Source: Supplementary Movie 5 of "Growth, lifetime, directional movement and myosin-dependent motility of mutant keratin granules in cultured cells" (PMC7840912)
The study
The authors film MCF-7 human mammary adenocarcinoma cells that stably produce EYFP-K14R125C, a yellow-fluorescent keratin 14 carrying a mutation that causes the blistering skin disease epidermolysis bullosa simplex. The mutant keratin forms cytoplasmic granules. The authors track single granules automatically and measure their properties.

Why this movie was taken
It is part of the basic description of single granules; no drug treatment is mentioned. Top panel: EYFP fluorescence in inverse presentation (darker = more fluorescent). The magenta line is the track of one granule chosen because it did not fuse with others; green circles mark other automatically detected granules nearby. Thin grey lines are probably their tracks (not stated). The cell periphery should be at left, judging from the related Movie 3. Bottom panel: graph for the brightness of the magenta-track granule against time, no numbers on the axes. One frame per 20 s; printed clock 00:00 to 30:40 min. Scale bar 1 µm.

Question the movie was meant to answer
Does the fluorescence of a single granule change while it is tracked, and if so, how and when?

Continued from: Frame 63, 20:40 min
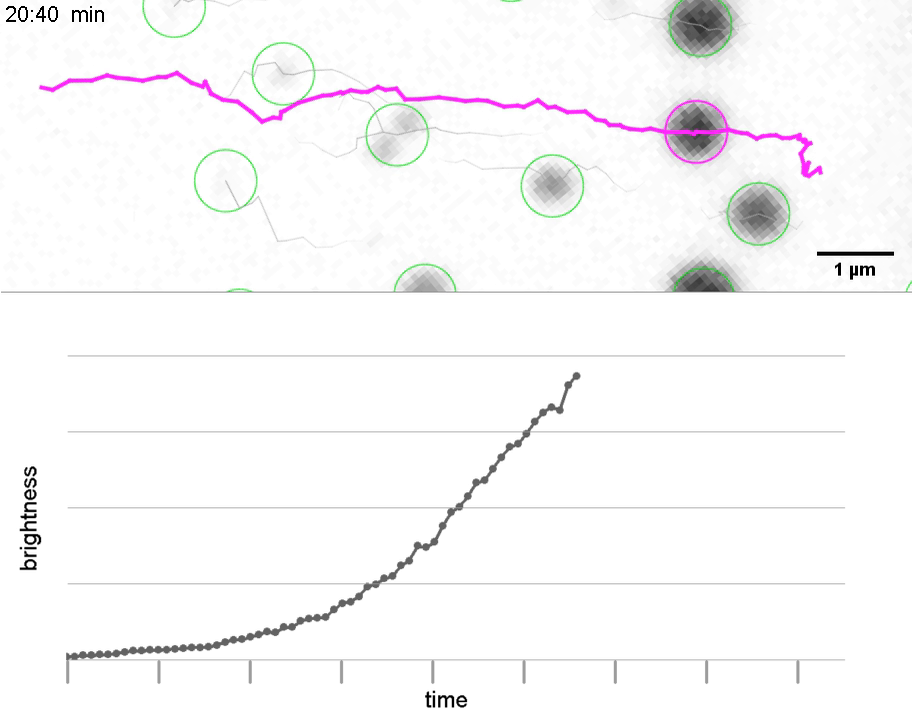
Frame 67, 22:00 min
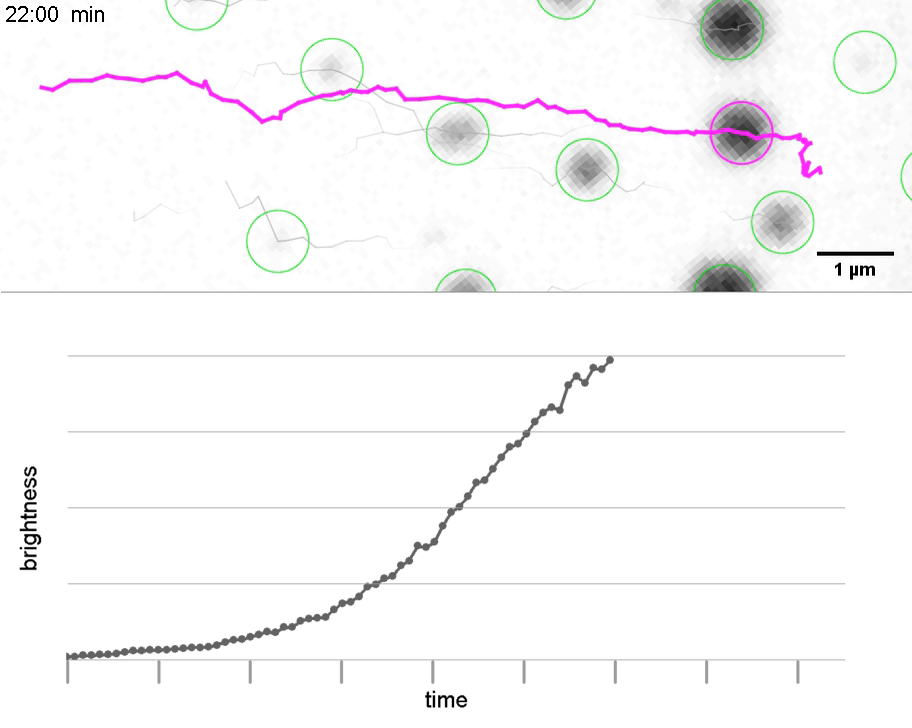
The followed granule now loads more slowly. Its EYFP rises only about 6% in 80 s, against 14% over the previous 80 s, with small dips that keep net gain close to measurement scatter. Uptake may be nearing balance with subunit release, but this is too brief to call a plateau. Transport does not slow with it: the granule still covers about 0.6 µm inward, without contact, so loading and movement seem at least partly independent.

The two light granules toward the periphery now complete their fusion. They remain distinguishable as a double body until about 21:20, draw into one elongated mass by 21:40 and are compact by 22:00. Contact therefore lasted about a minute before coalescence, and light granules can fuse too.

The large granule just ahead keeps fading while a light granule farther back gains signal, which fits continuing disassembly beside growth. The faintest peripheral granule travels about 1 µm with almost no gain, so fast transport does not ensure loading.

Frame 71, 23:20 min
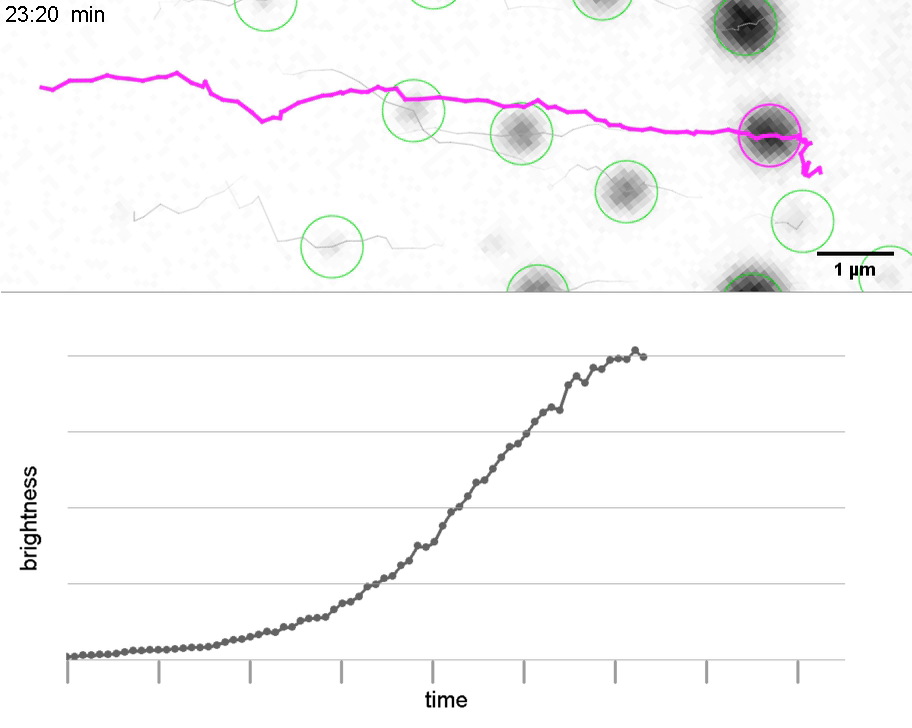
The followed granule has nearly stopped gaining keratin: its EYFP stays within about 3% of the 22:00 value and ends only about 1% higher. This extends the slowing seen then and suggests that subunit uptake and release are now close to balance, although a depleted local pool could also explain it. It still moves about 0.4 µm inward without contact, so transport outlasts net growth.

The granule just ahead now loses most of its remaining signal, chiefly after 22:20, and is a faint remnant by 23:20. The fading first noticed at 19:20 was therefore probably the slow onset of disassembly. The followed granule, only 1.2 µm away, and the other heavy granules stay dense, so dissolution is decided granule by granule.

Transport is graded: a light granule toward the periphery covers about 1.2 µm, the next two inward about 0.8 and 0.6 µm. Their spacing shrinks as inward movement slows, which probably favours encounters and later fusion.

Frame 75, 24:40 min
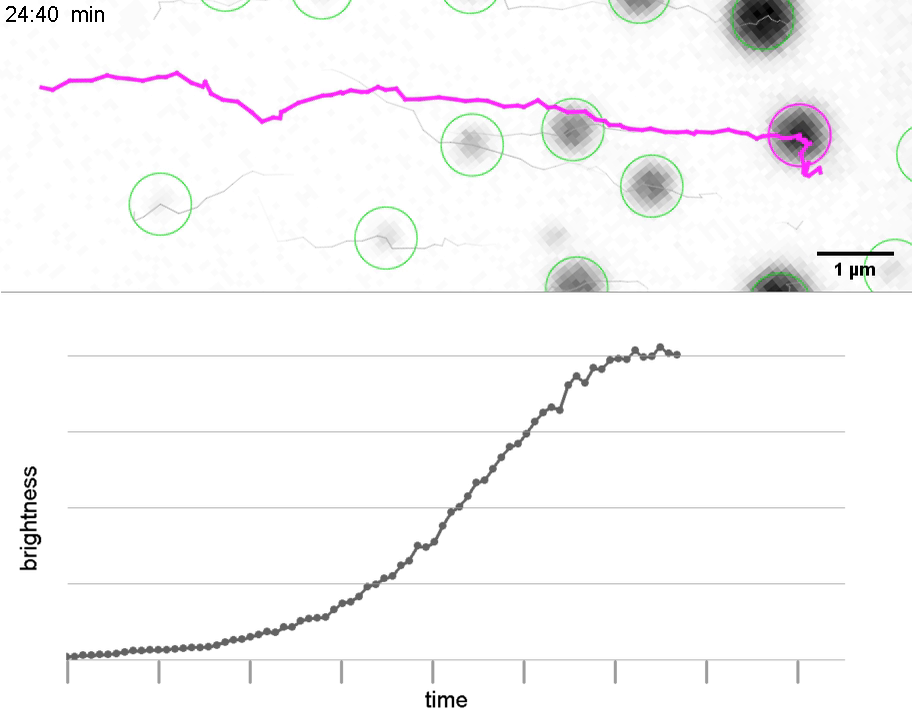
The followed granule has stopped growing overall: its EYFP wavers within about 3% and ends only about 1% above 23:20. With net gain near zero since about 22:00, this is now probably a real plateau in which subunit uptake and release balance, although a smaller supply of soluble keratin would look similar. A denser granule nearby makes a signal ceiling unlikely. The granule still moves about 0.4 µm inward without contact, but it is reaching the part of its path where directed travel gives way to wandering.

The remnant ahead drops out of detection at 23:40, so its disassembly is probably complete, yet its release of subunits is not followed by renewed growth here.

Toward the periphery, three light granules still move in graded steps, about 0.9, 0.7 and 0.35 µm, so they crowd together without touching. A barely detectable granule, tracked from 23:40, makes only small shifts until 24:20, then moves nearly 0.3 µm in 20 s, as if transport had just engaged it.

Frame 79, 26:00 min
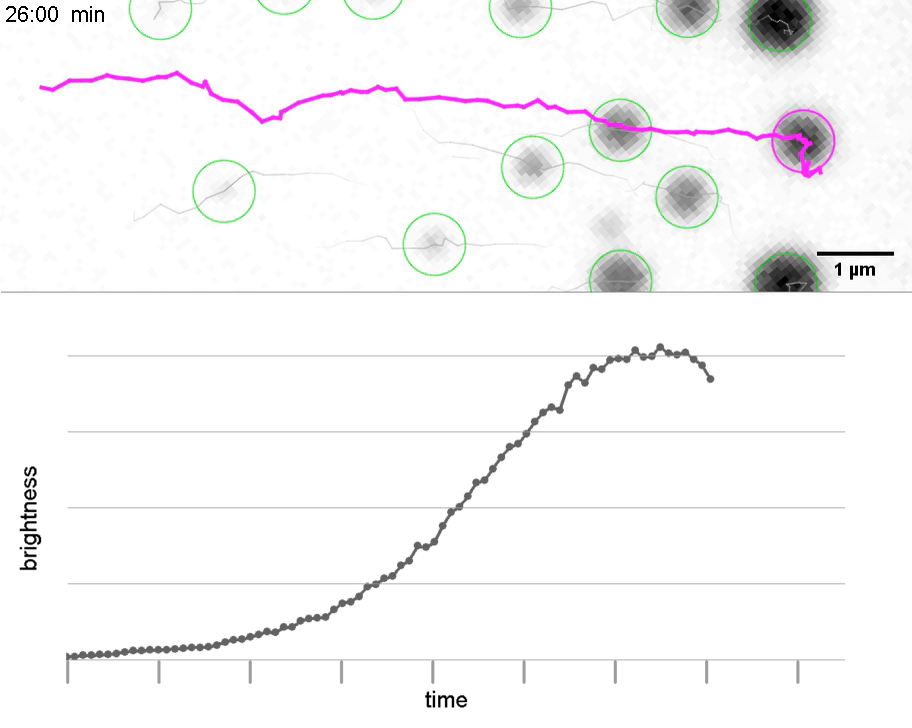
The followed granule has probably tipped from balance into net loss. Its EYFP holds until 25:00, then falls about 9% by 26:00 in three consecutive drops, the last the largest. This exceeds the earlier 3% scatter, so subunit release probably now outpaces uptake, although one minute cannot yet establish disassembly. The heavy granules on either side stay dense, which argues against bleaching or a general focus shift; a small change in this granule's own height is still possible.

Directed transport ends at about the same time: the granule shifts only about 0.1 µm in 80 s, against 0.4 µm before. It may have entered a region where inward flow is weak and loss is favoured, but which change drives the other, if either does, is unknown.

Lighter granules behind it still travel 0.5–0.8 µm inward, so the nearest closes from about 2.0 to 1.7 µm. Nothing touches the followed granule. Two faint granules farther inward drop out of detection, consistent with disassembly or with leaving the field or focus.

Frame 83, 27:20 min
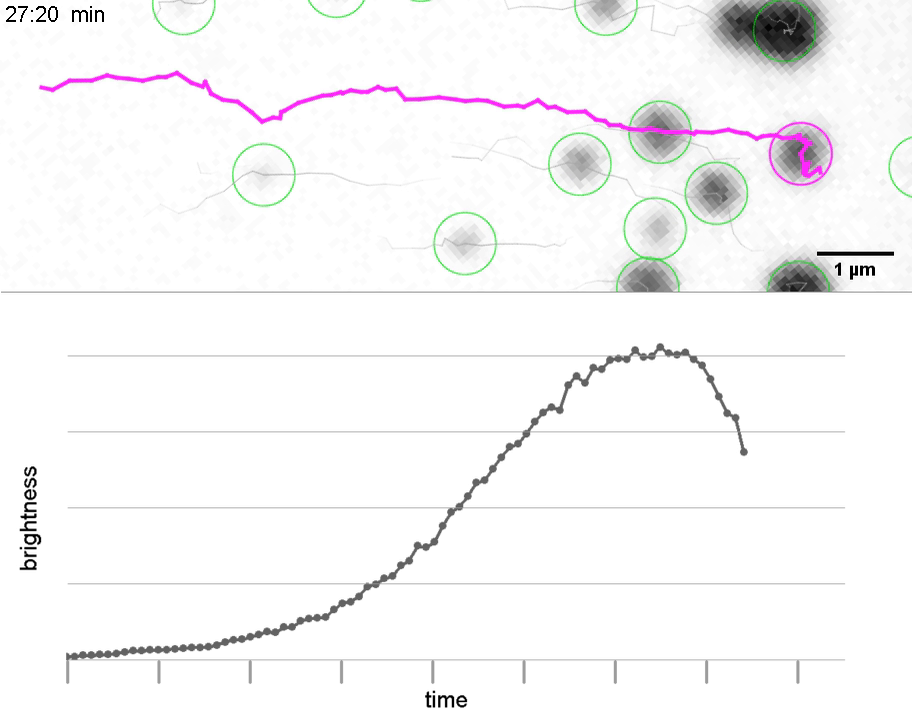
The followed granule is now clearly in net loss, so the decline begun after 25:00 was no passing fluctuation. Its EYFP falls about 26% in 80 s, to roughly two-thirds of its peak. The drop nearly pauses at 27:00, then takes its largest step by 27:20. Subunit release probably now exceeds uptake, which fits early disassembly. The two lighter granules behind it hold or gain signal and nearby heavy ones stay dense, so bleaching or a general focus shift cannot easily explain the loss. The granule's outline also narrows by about 15%, whereas leaving focus would spread it, so a change in its own height is an unlikely cause. It moves only about 0.2 µm, sideways rather than inward.

Light granules still travel inward by 0.4–0.6 µm, and the nearest closes from about 1.7 to 1.2 µm, so loss precedes any contact.

At the field edge, a moderately loaded granule catches up with a heavy one, abruptly closing the last gap by 27:20. They form a two-lobed body with one detection: contact, perhaps early fusion.

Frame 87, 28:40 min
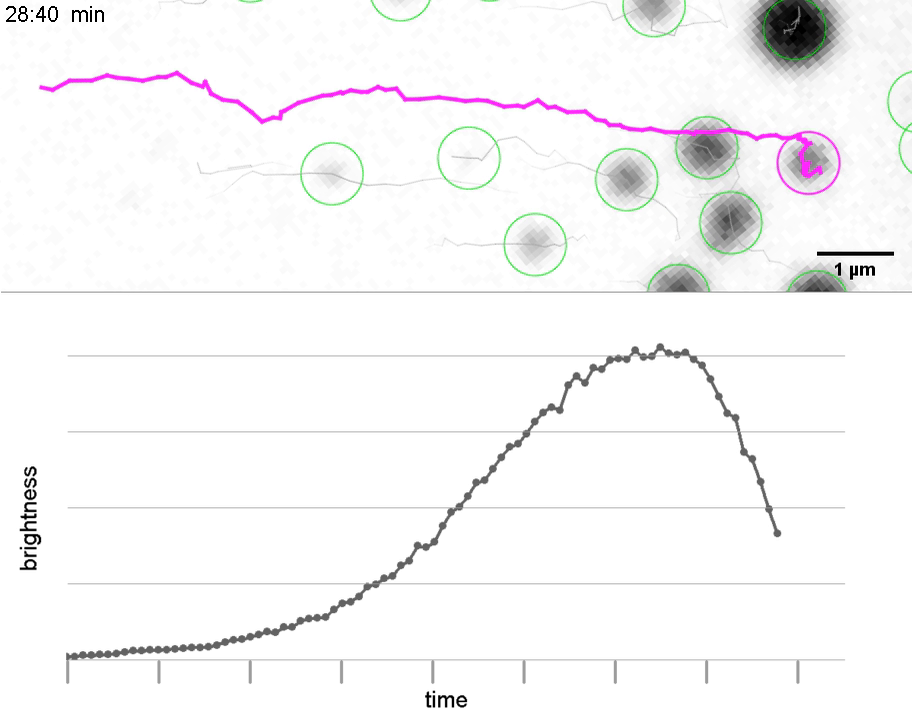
The followed granule is unloading faster than it loaded. Its EYFP falls about 39% in 80 s to roughly 40% of its peak: a small step by 27:40, then three larger, similar drops. With net loss now sustained for over three minutes, disassembly into soluble subunits is much the likeliest explanation. Neighbours about 1.3 µm away stay dense, so bleaching or a general focus shift fits poorly. The granule itself keeps getting smaller as it dims, the opposite of what defocus would do. It shifts only about 0.2 µm and touches nothing.

The contact seen at the field edge now becomes fusion: the two-lobed body shortens by 28:00 and is nearly round by 28:40. Nearby, a light granule loses its detection at 27:40 but stays visible beside a denser one until 28:20. By 28:40 the two form one elongated body with more signal than the denser one had before, so they are fusing too, and loss of detection again did not mean loss of the granule.

Light peripheral granules still travel 0.6–0.9 µm inward, and another barely detectable one appears at 28:20. Inward transport therefore continues while the followed granule dissolves.

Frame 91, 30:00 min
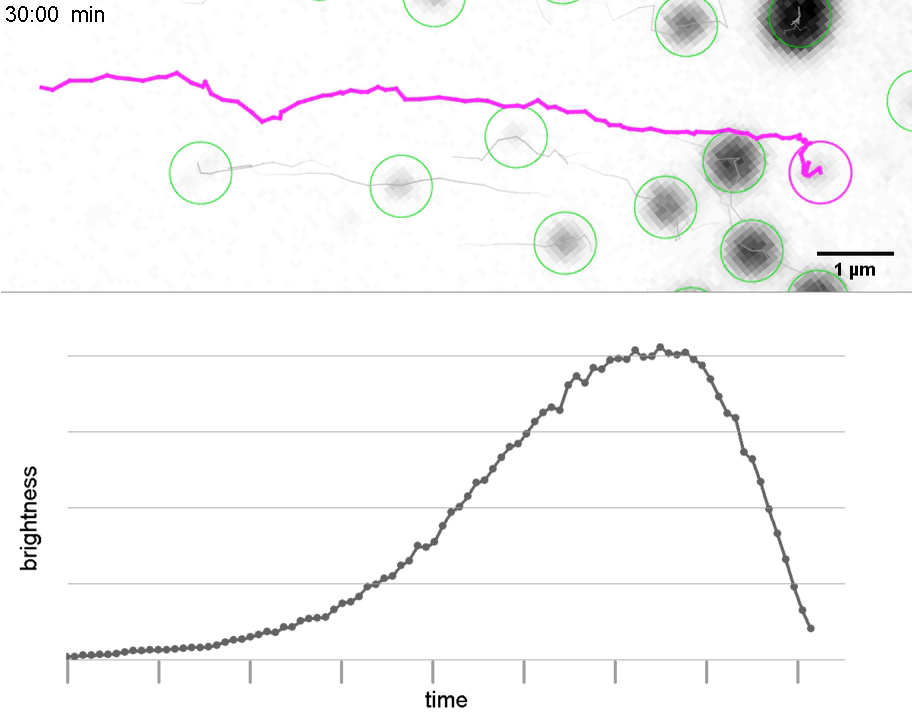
The followed granule has almost completely dissolved. Its EYFP falls another 75% in 80 s, to about a tenth of its peak, and only a small, faint remnant is left. About 22 minutes of loading is thus nearly undone in five. The granule loses similar absolute amounts every 20 s, easing slightly at the end, so its fractional loss rises as it shrinks. Such a nearly straight fall does not fit equal release throughout, and release from a shrinking surface alone should slow more; perhaps some enzyme or other factor works at a fixed rate, though blur and the brightness measure limit this reading.

The granule shifts only 0.2 µm and meets no other. Two granules just behind it move inward by about 0.4 µm and gain signal, one ending 1.1 µm away, so bleaching or a shared focus change cannot explain the loss. The other owes at least part of its gain to the fusion under way at 28:40: it rounds up by 29:00. Both may take up some of the released keratin, but this cannot be traced.

Toward the periphery, two very faint granules become detectable side by side at 29:40; only one detection remains at 30:00, too close to the limit to call fusion. Formation and inward transport thus continue as this granule's keratin probably returns to the soluble pool.

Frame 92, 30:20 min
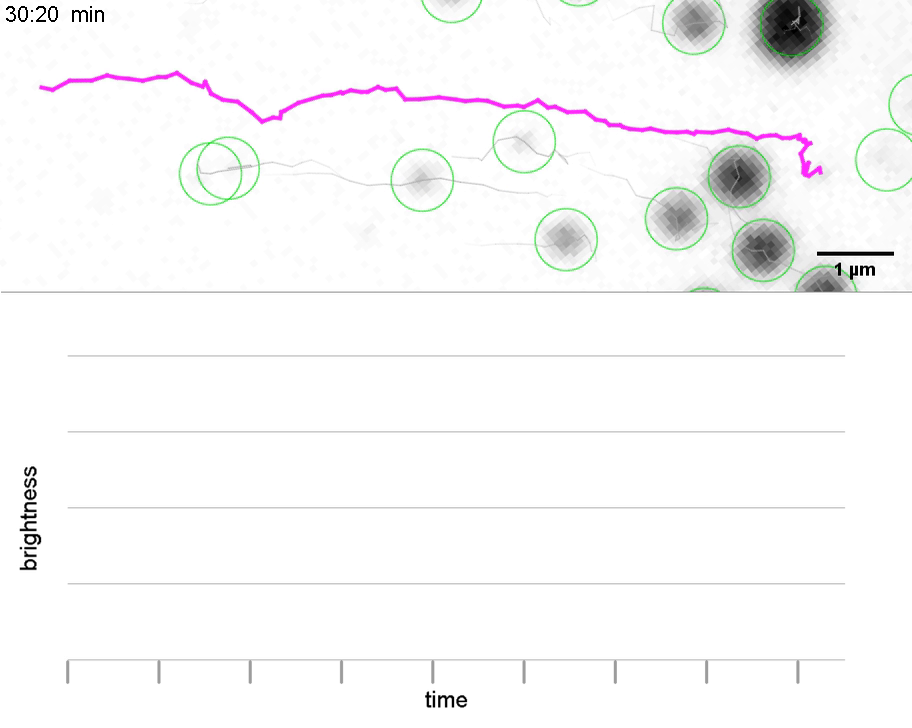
The followed granule drops out of detection, close to the end of a life cycle of slow loading, a short plateau and rapid loss, all without visible fusion. At 30:00 it held about a tenth of its peak EYFP and was still losing roughly 6% of peak per 20 s. A last trace of it remains visible at the end of its path, fainter and smaller than before and in almost the same place, so its keratin is still leaving little by little rather than vanishing at once, as gradual dissolution predicts. The brightness curve empties because tracking ends, so zero signal was not measured. A very faint granule becomes detectable about 0.9 µm farther inward; with the remnant still in place, it must be a different granule.

The two granules just behind stay dense and move about 0.2 µm, which again argues against bleaching or a shared focus shift. A light granule farther back travels almost 0.3 µm inward, so transport continues. Toward the periphery, both very faint granules are detected again, about 0.25 µm apart, so the single detection at 30:00 was not fusion.

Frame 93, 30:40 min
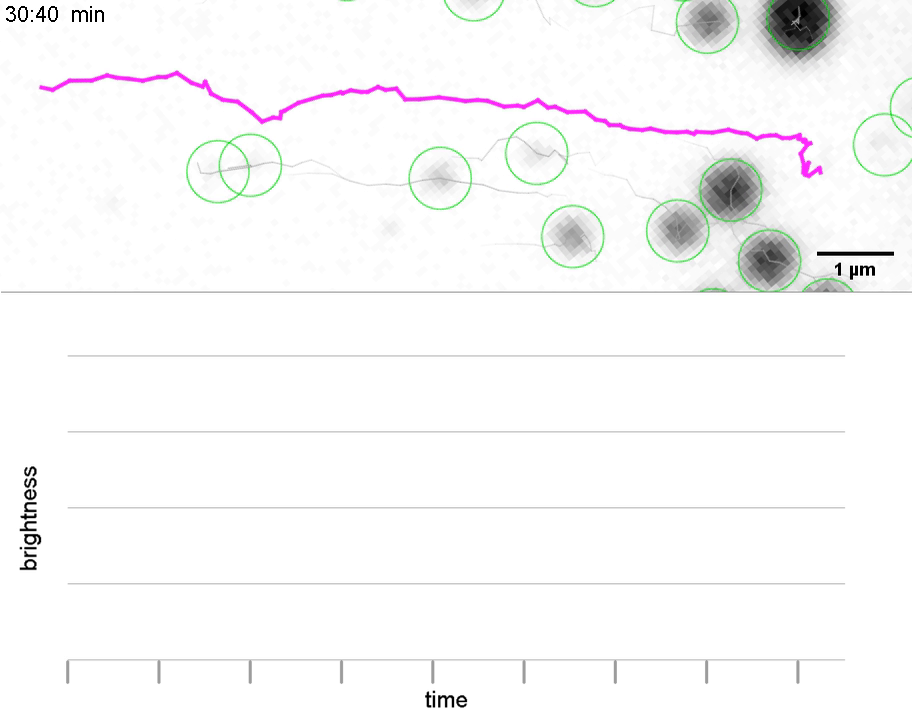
The followed granule is gone. The trace still visible at 30:20 has faded, and no distinct body is left at the inner end of its path, which favours completed dissolution over a brief dip out of focus. The nearby granules stay dense, so the cytoplasm here still supports condensed keratin even though this granule has lost its own.

Around the vacated site, three loaded granules shift sideways together by 0.15–0.2 µm instead of inward. Granules elsewhere move in other directions, so stage drift is unlikely. Inward flow probably gives way here to local rearrangement, as it did when the followed granule stopped advancing.

Lighter granules toward the periphery still travel inward by up to 0.3 µm. The two very faint ones separate from about 0.25 to 0.4 µm because the leader moves faster, so closeness again did not mean fusion.

This granule's EYFP therefore rose gradually, plateaued and fell quickly without fusion, most simply by exchange with soluble keratin; one track cannot show how typical that is.

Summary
These cells keep mutant keratin turning over: granules appear near the presumed periphery, drift inward, load keratin, sometimes fuse, and often dissolve. The followed granule is detected from about 00:20 and travels some 10 µm inward, mostly at 0.3–0.6 µm/min. Actin is unlabelled here, but in keratinocytes with a related mutation, actin disruption almost stops inward movement [PMC7177522]. The granule's EYFP climbs slowly at first, accelerates until about 15:00, rises nearly steadily to about 21:00, then slows and plateaus around 22:00–25:00. Directed travel ends at about 24:40–26:00, and the signal falls to about a tenth of its peak by 30:00, after which tracking ends; a trace is still visible at 30:20 and gone by 30:40. Probably subunit uptake first exceeds release, then matches it, then falls behind.

Other granules follow different courses side by side. Pairs fuse and round up (07:20, 08:40, 13:40, 21:40, 28:40), including very faint ones the detection misses (by 16:20), and heavy granules fade (00:00–04:00, 14:20–17:00, 19:20–23:40) while neighbours stay dense. New faint granules keep appearing toward the periphery, so dissolution coexists with continued formation.

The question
Yes: a single granule's fluorescence changes greatly without visible fusion. It rises from near zero over about 22 minutes (frames 12:00 and 19:20), levels off at 22:00–25:00 and then falls (26:00). The loss is several times faster than the gain, taking about five minutes; by 30:40 no distinct body remains at the path's end.

The movie answers whether and when clearly for this granule, and how only partly. The smooth rise without contact favours exchange with soluble keratin, which is not directly visible. Dense neighbours argue against bleaching or shared defocus, and the granule narrows as it dims, where its own defocus would broaden it. One selected track cannot show what is typical.

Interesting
1. Net loss begins as directed transport ends (25:00–26:00). An inner zone may favour disassembly, or both changes may reflect granule age. The study's whole-cell Movie 1 shows heavy granules confined to a belt, with few beyond about 8 µm inward of the outermost granules for an hour; both ideas could explain that. The timing here is clear, but it is one granule, and another kept drifting while dissolving (15:40–17:00). Many tracks could be aligned by position and by age, then compared after actin or kinase inhibition.

2. Fused granules become nearly round within roughly 20–80 s of forming one body, suggesting soft, possibly liquid-like material. I am moderately confident, because blur can make small bodies look round. Faster, higher-resolution imaging could test whether rounding time scales with size, and bleaching half a granule would test internal mixing.

3. Dissolution is individual, and the followed granule loses similar absolute amounts per 20 s as it shrinks (27:00–30:00). A nearly straight fall fits neither release in proportion to content nor, as well, release from a shrinking surface; a rate-limiting factor is one guess. Granules just behind gain signal meanwhile, but one of them has just fused, so local reuse is only a guess too. I am fairly sure of the individuality, less of the kinetics. Volumetric imaging would test the kinetics; photoconverting one granule would trace its keratin.

